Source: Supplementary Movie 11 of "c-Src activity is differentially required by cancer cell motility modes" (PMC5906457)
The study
The authors change Src activity in human A375 melanoma cells (BRAF V600E mutant), with inhibitors or by expressing Src variants, and examine cell shape, cytoskeleton, mechanics and movement on adhesive glass, on uncoated glass, in collagen and under confinement.

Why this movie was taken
It shows A375 cells with no Src construct and no drug listed, as the comparison for cells expressing a constitutively active Src. The cells are confined under a slab of PDMS held up by beads of about 3 µm. Green is EGFP-tagged regulatory light chain (RLC), reporting myosin; red is FusionRed-F-tractin, reporting F-actin. Single two-colour panel, spinning disk confocal, one optical section (central according to the movie legend; the matching figure legend says ventral). The printed clock runs from 0 to 178 min over 90 frames, about 2 min apart. No scale bar is seen in the first and last frames.

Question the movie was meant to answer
In confined cells without altered Src, where are myosin and F-actin found, and what do the cell outline and cell position do over time?

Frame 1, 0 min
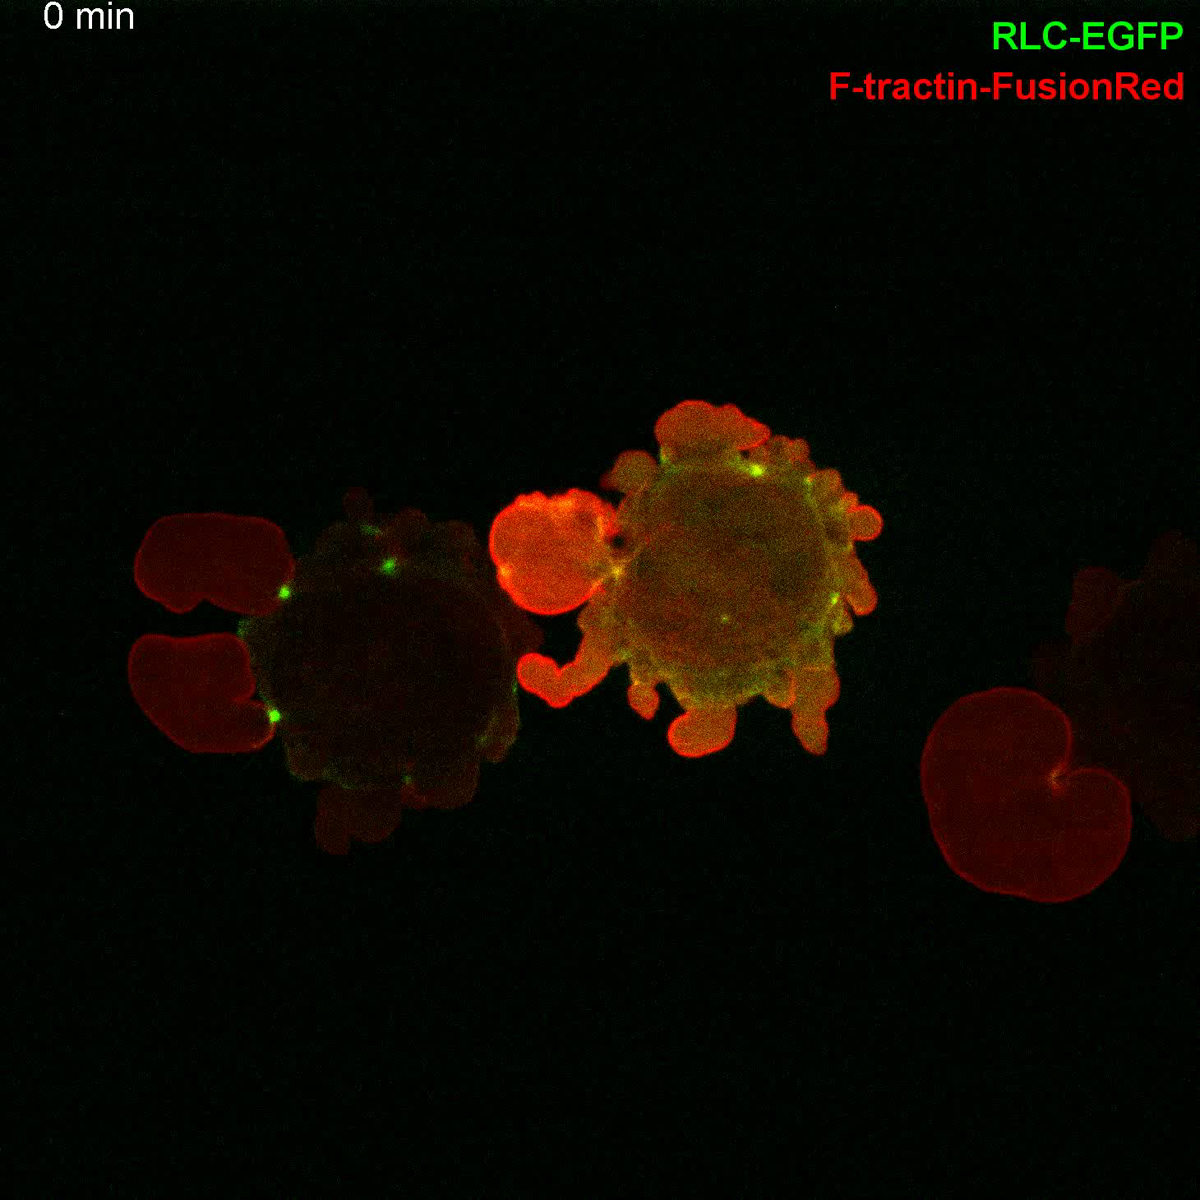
These are A375 melanoma cells squeezed into a gap of about 3 µm, where the actomyosin cortex under the plasma membrane probably dominates shape. Myosin II pulls on cortical F-actin and pressurises the cytoplasm. In other confined cells, membrane then bulges out as a bleb wherever the cortex tears or detaches, and the bleb regrows a cortex that can contract and retract it. One large, stable bleb can drive migration if cortex flows rearward and grips the surroundings. With no Src construct or drug, the movie asks how this machinery behaves at baseline.

The cells are already blebbing strongly. The central cell has a broad, round body, probably holding the flattened nucleus, with blebs of many sizes around its whole margin, so it has no single front. Its neighbours carry larger lobes: two on one side of one cell, and a kidney-shaped one on the cell at the field edge. F-tractin outlines most blebs, so they have an actin cortex, whereas RLC gathers in foci at the body margin and bleb necks. Myosin there probably constricts the necks. The cells differ in reporter brightness, probably through expression level, so that says little about their relative actin or myosin. Whether these blebs persist or move the cells cannot yet be judged.

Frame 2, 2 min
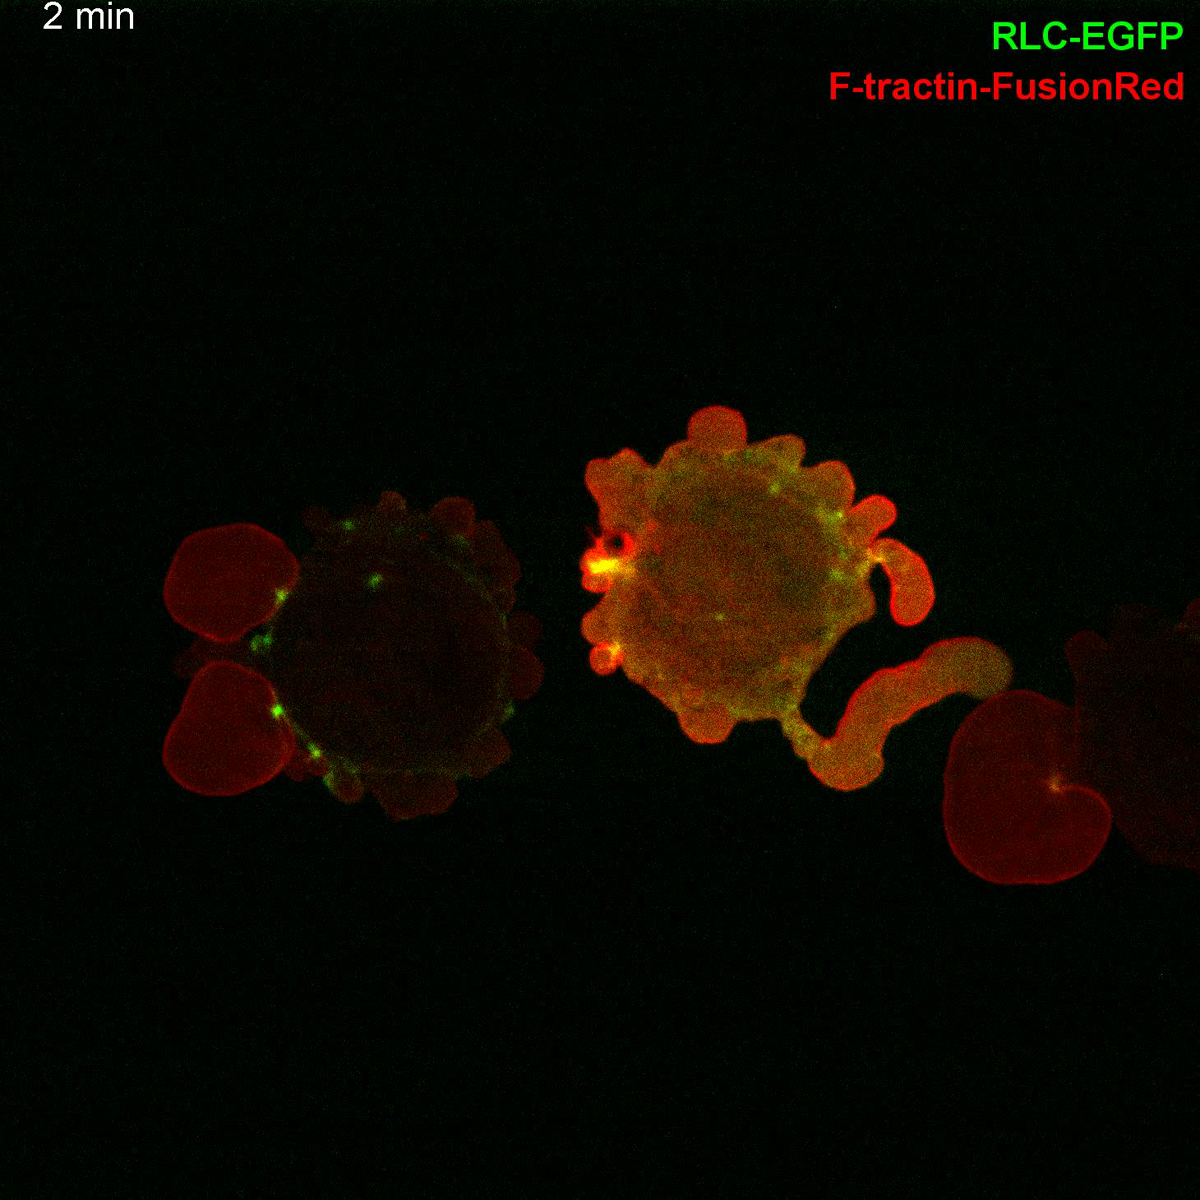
The central cell has pulled in its largest bleb and inflated another across the body, so pressure release has switched sides within 2 min. The round bleb facing the left neighbour has shrunk to a crumpled stub where RLC and F-tractin are concentrated together, as expected if myosin contracts the bleb's regrown actin cortex. The bent bleb below it has also shortened to a small knob with a bright base.

On the opposite side, a long, curved bleb now extends on a narrow neck, near where a short one stood. Its F-tractin rim is clear along the shaft but faint at the tip, suggesting that the tip is the newest membrane and has little cortex yet. Cytoplasm squeezed from the collapsing bleb may have helped fill it, though the order cannot be resolved.

The body has hardly moved, so this turnover has not become migration. The neighbours' large lobes persist, with RLC foci still at the left cell's necks, so some blebs last longer than others.

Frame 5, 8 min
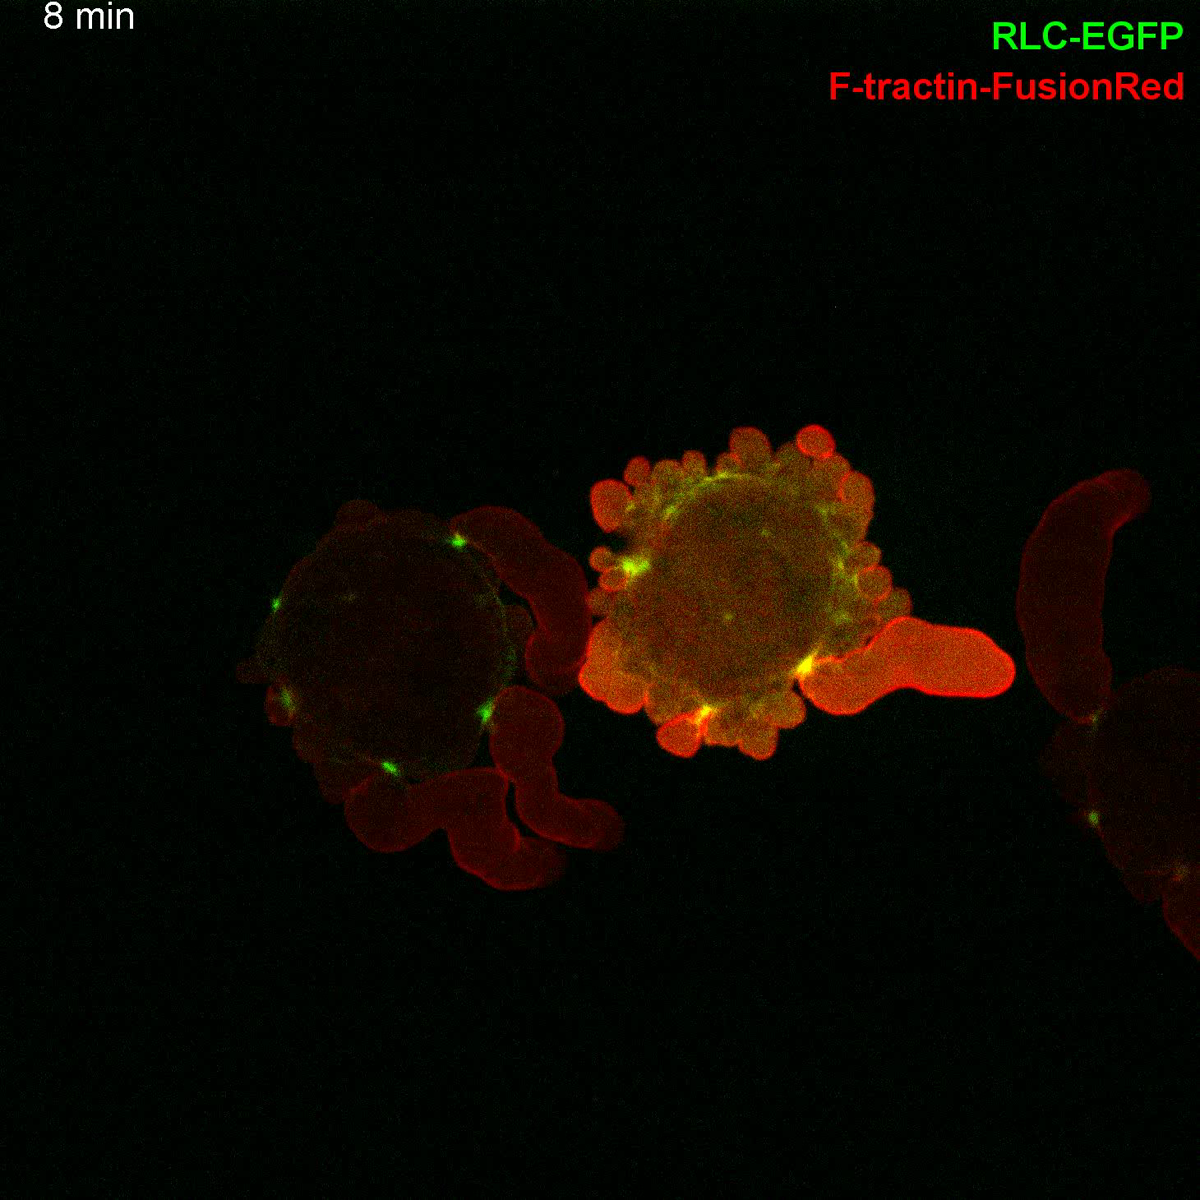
All three cells keep moving cytoplasm between blebs, so their largest protrusions change sides while the central and left bodies stay put. The left cell's two lobes shrink and are gone by 8 min, while long, bent blebs grow on the side facing the central cell. New blebs are already swelling before the old ones finish collapsing, as expected if contraction on one side pumps fluid to weaker cortex elsewhere. The edge cell likewise loses its kidney-shaped lobe and extends one long bleb and a second lobe from other parts of its margin; its body, partly out of view, slides a little toward that second lobe. These large lobes are therefore temporary, and my earlier contrast in lifetimes was overstated.

The central cell's long bleb persists but becomes shorter and broader. F-tractin now outlines its once-faint tip, consistent with actin cortex rebuilding there, while RLC and F-tractin concentrate at its neck. RLC also forms arcs around the body, inside the ring of small blebs. Myosin thus sits mainly at the body margin and necks, where it probably generates pressure and constricts necks rather than pulling the cell forward.

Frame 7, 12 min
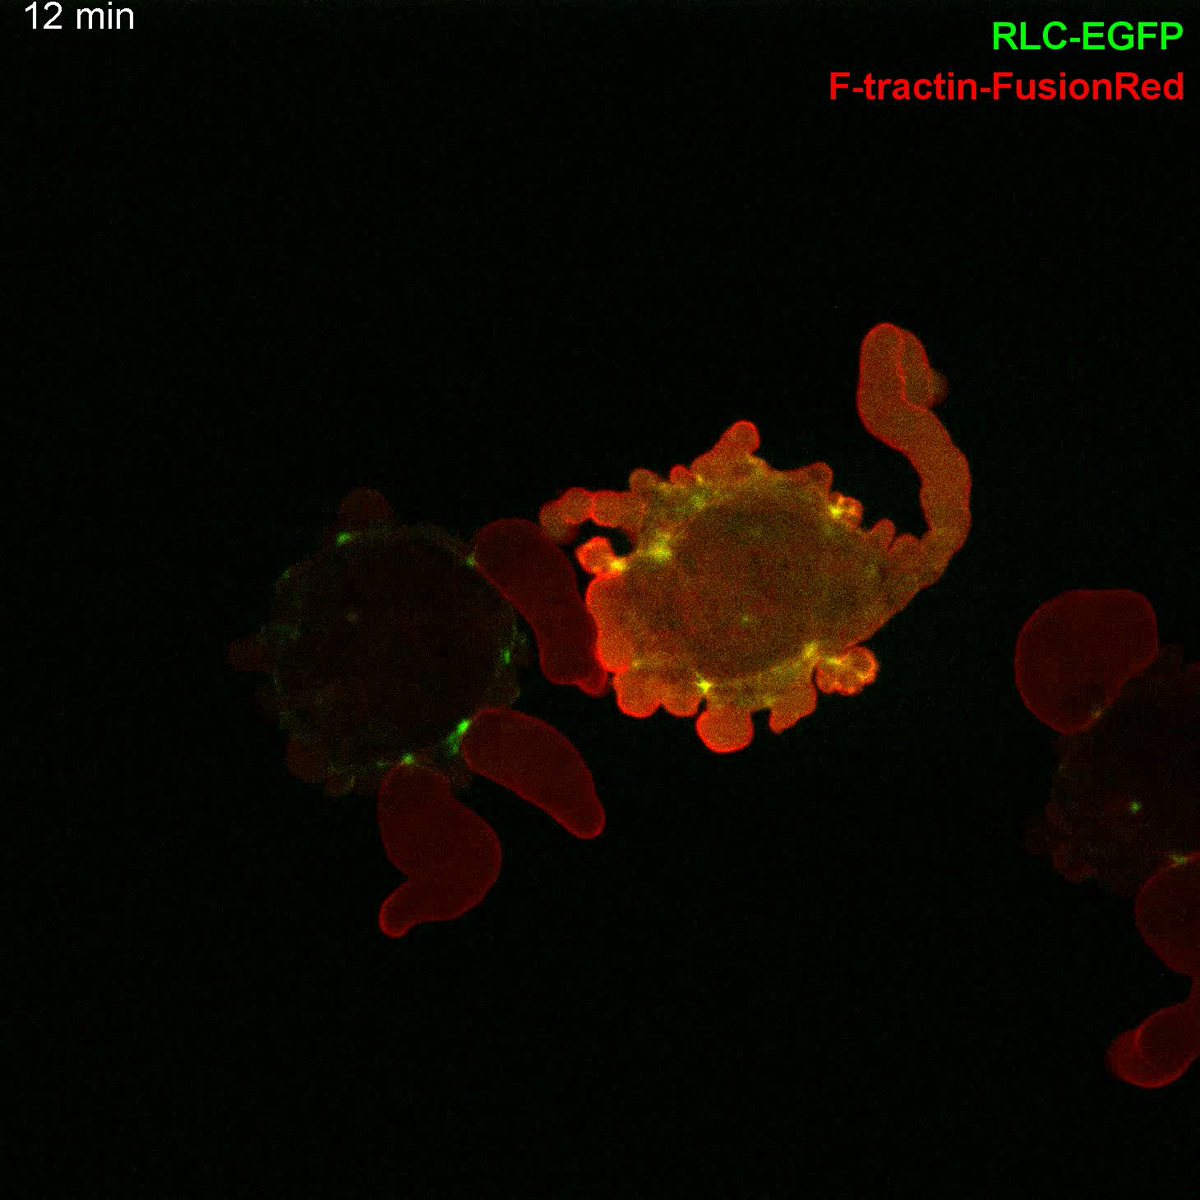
The central cell has again moved its main outlet for pressure, emptying one large bleb and filling another beside it within 4 min. Its long bleb shortened to an oval by 10 min, with RLC and F-tractin still concentrated at the neck, then crumpled into a lobed stub containing both. This second collapse fits myosin contracting a rebuilt actin cortex. Most of the emptying and the new extension came after 10 min, so the expelled cytoplasm probably helped fill the new bleb.

That bleb is long and bent and, unlike the others, opens from a broad, tapering base without an RLC focus, so the body becomes pear-shaped. Near its tip, an F-tractin line crosses the interior, with a dimmer bulge outside it. The line is probably old cortex left behind when membrane detached, although a fold is possible.

The neighbours' blebs shorten and broaden, with RLC still at the left cell's necks, while the edge cell extends another bleb. The bodies barely shift.

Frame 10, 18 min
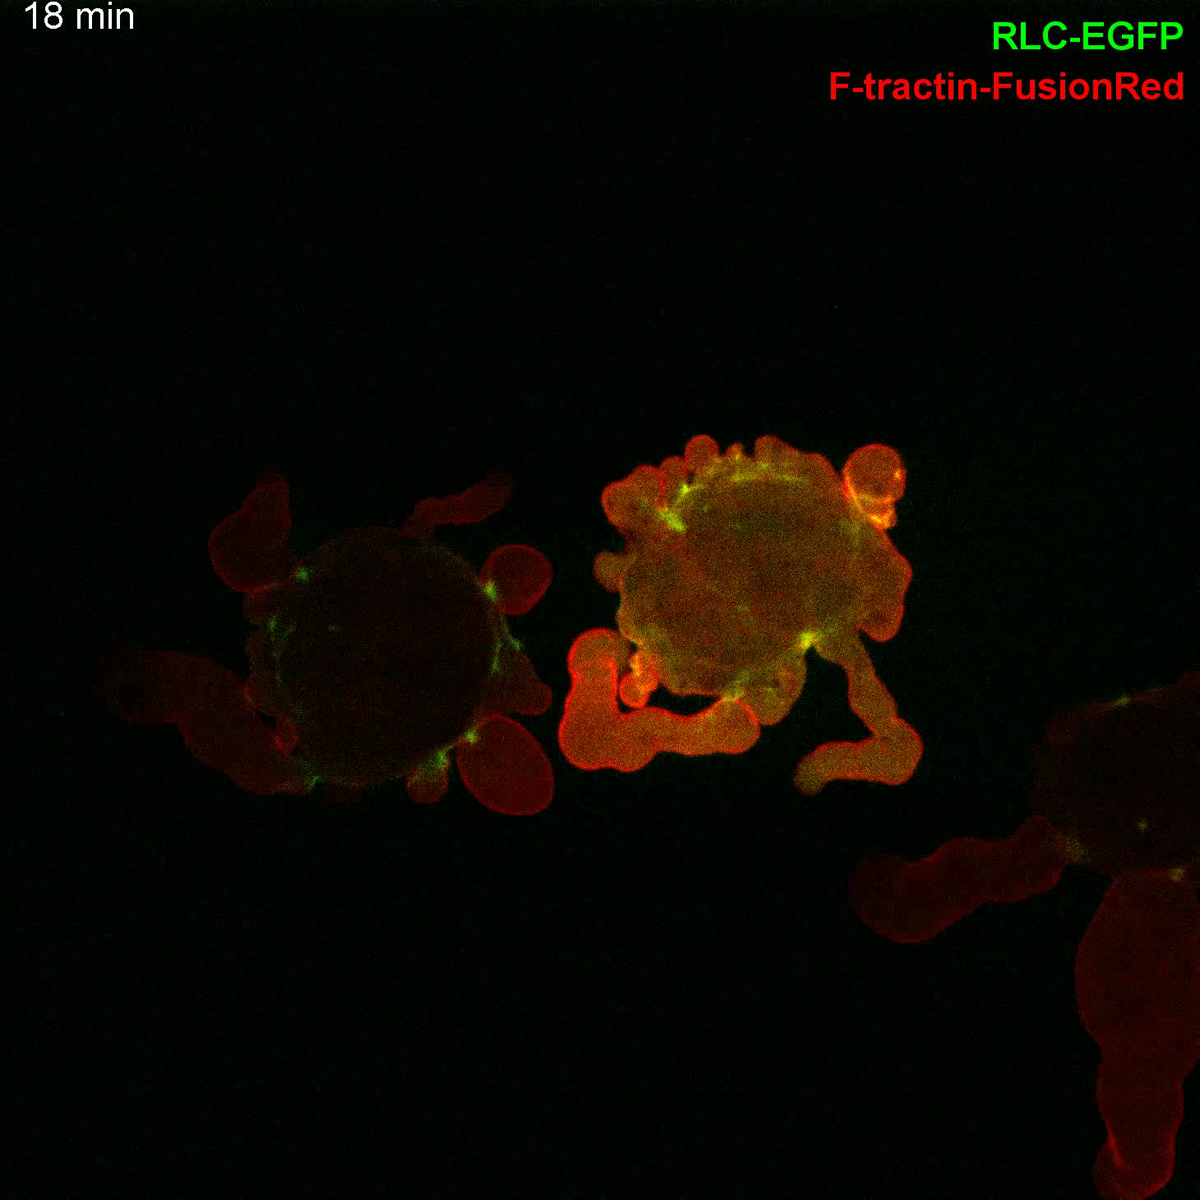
The central cell has again emptied its main bleb and filled others, while its body rounds up in place. The long, bent bleb shortens into a broad, two-lobed one by 14 min, pinches into a neck by 16 min, and is a small knob crossed by F-tractin lines at 18 min. Its neck therefore formed after inflation. The dim bulge beyond the F-tractin line probably became a side lobe, favouring old cortex over a fold.

A new bleb appears on the flank facing the left cell by 14 min, and its F-tractin rim strengthens as cortex rebuilds. Another emerges by 18 min during the final collapse. It opens beside an RLC focus left where the lobed stub retracted, so myosin foci can precede blebs; contraction there may reopen weak cortex, not only constrict necks.

The left cell sends blebs out on its far side as two older ones shrink, though one RLC-necked bleb persists. The edge cell loses one lobe and extends two long ones. Neither the central nor the left body travels appreciably.

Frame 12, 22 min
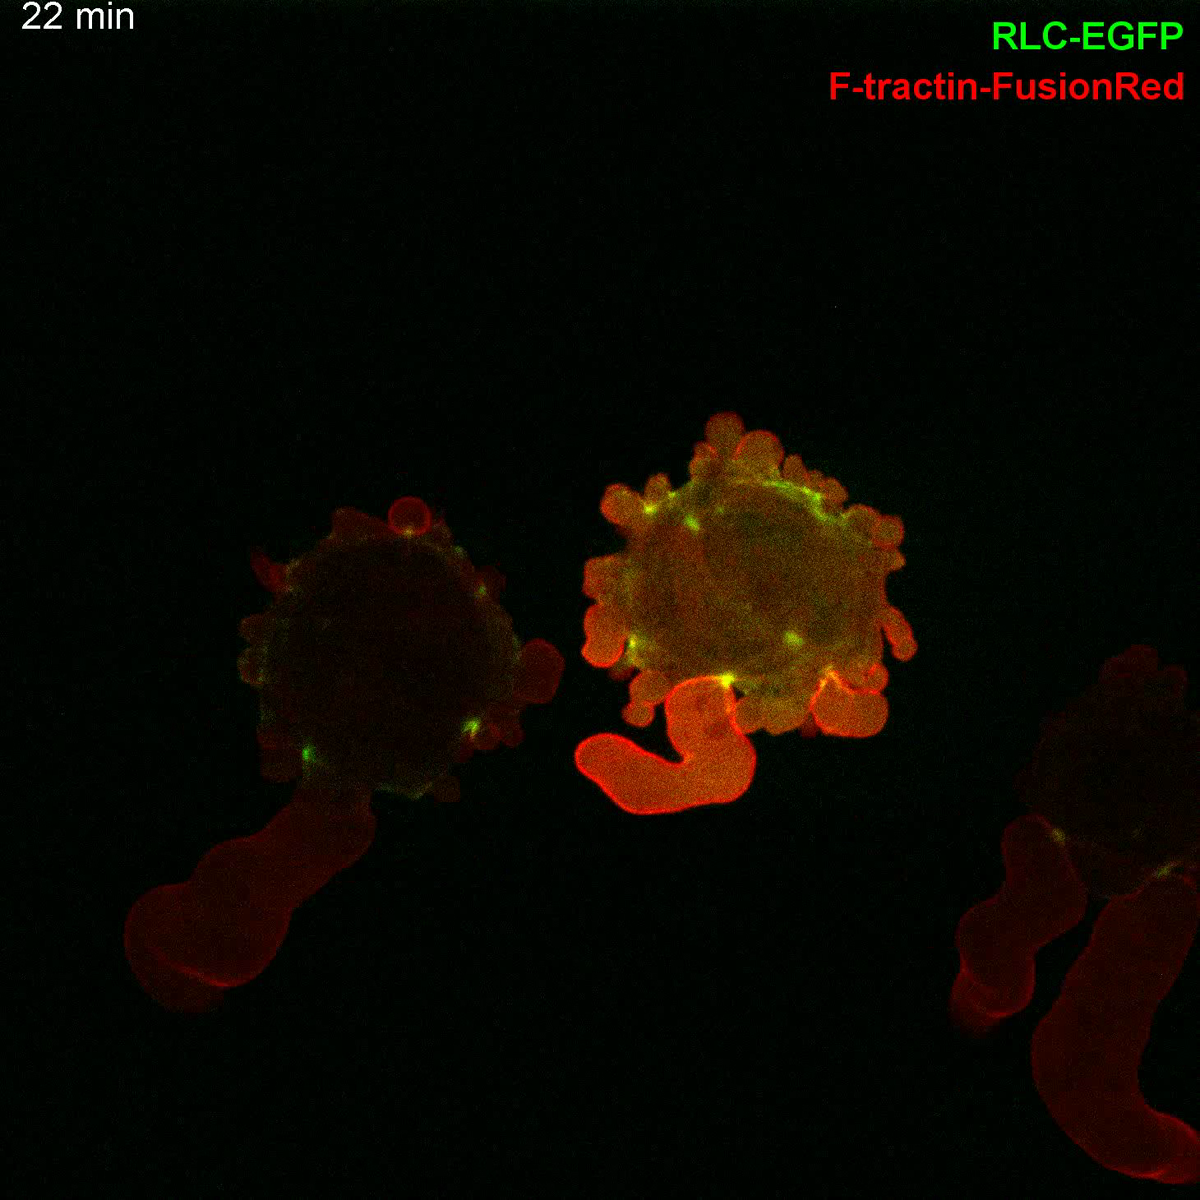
The cells are gathering their displaced cytoplasm into fewer, larger blebs, still without moving their bodies. In the central cell, the knob retracts by 20 min, leaving an RLC focus that has become part of a margin arc by 22 min, with only small blebs outside it. Myosin foci therefore do not reliably reopen a large bleb. The newest bleb gains a stronger F-tractin rim, shortens, and by 22 min is a squat lobe with F-tractin at its base. The bleb facing the left cell survives and broadens, although RLC is concentrated at its neck, so neck myosin alone does not force collapse.

The left cell loses most of its large blebs, including the long-lived RLC-necked one, while one long bleb dominates its underside. Pooled pressure could favour a single outlet. That bleb and the edge cell's shorter one each have an F-tractin line with a dim cap beyond, suggesting stepwise tip growth as membrane leaves old cortex.

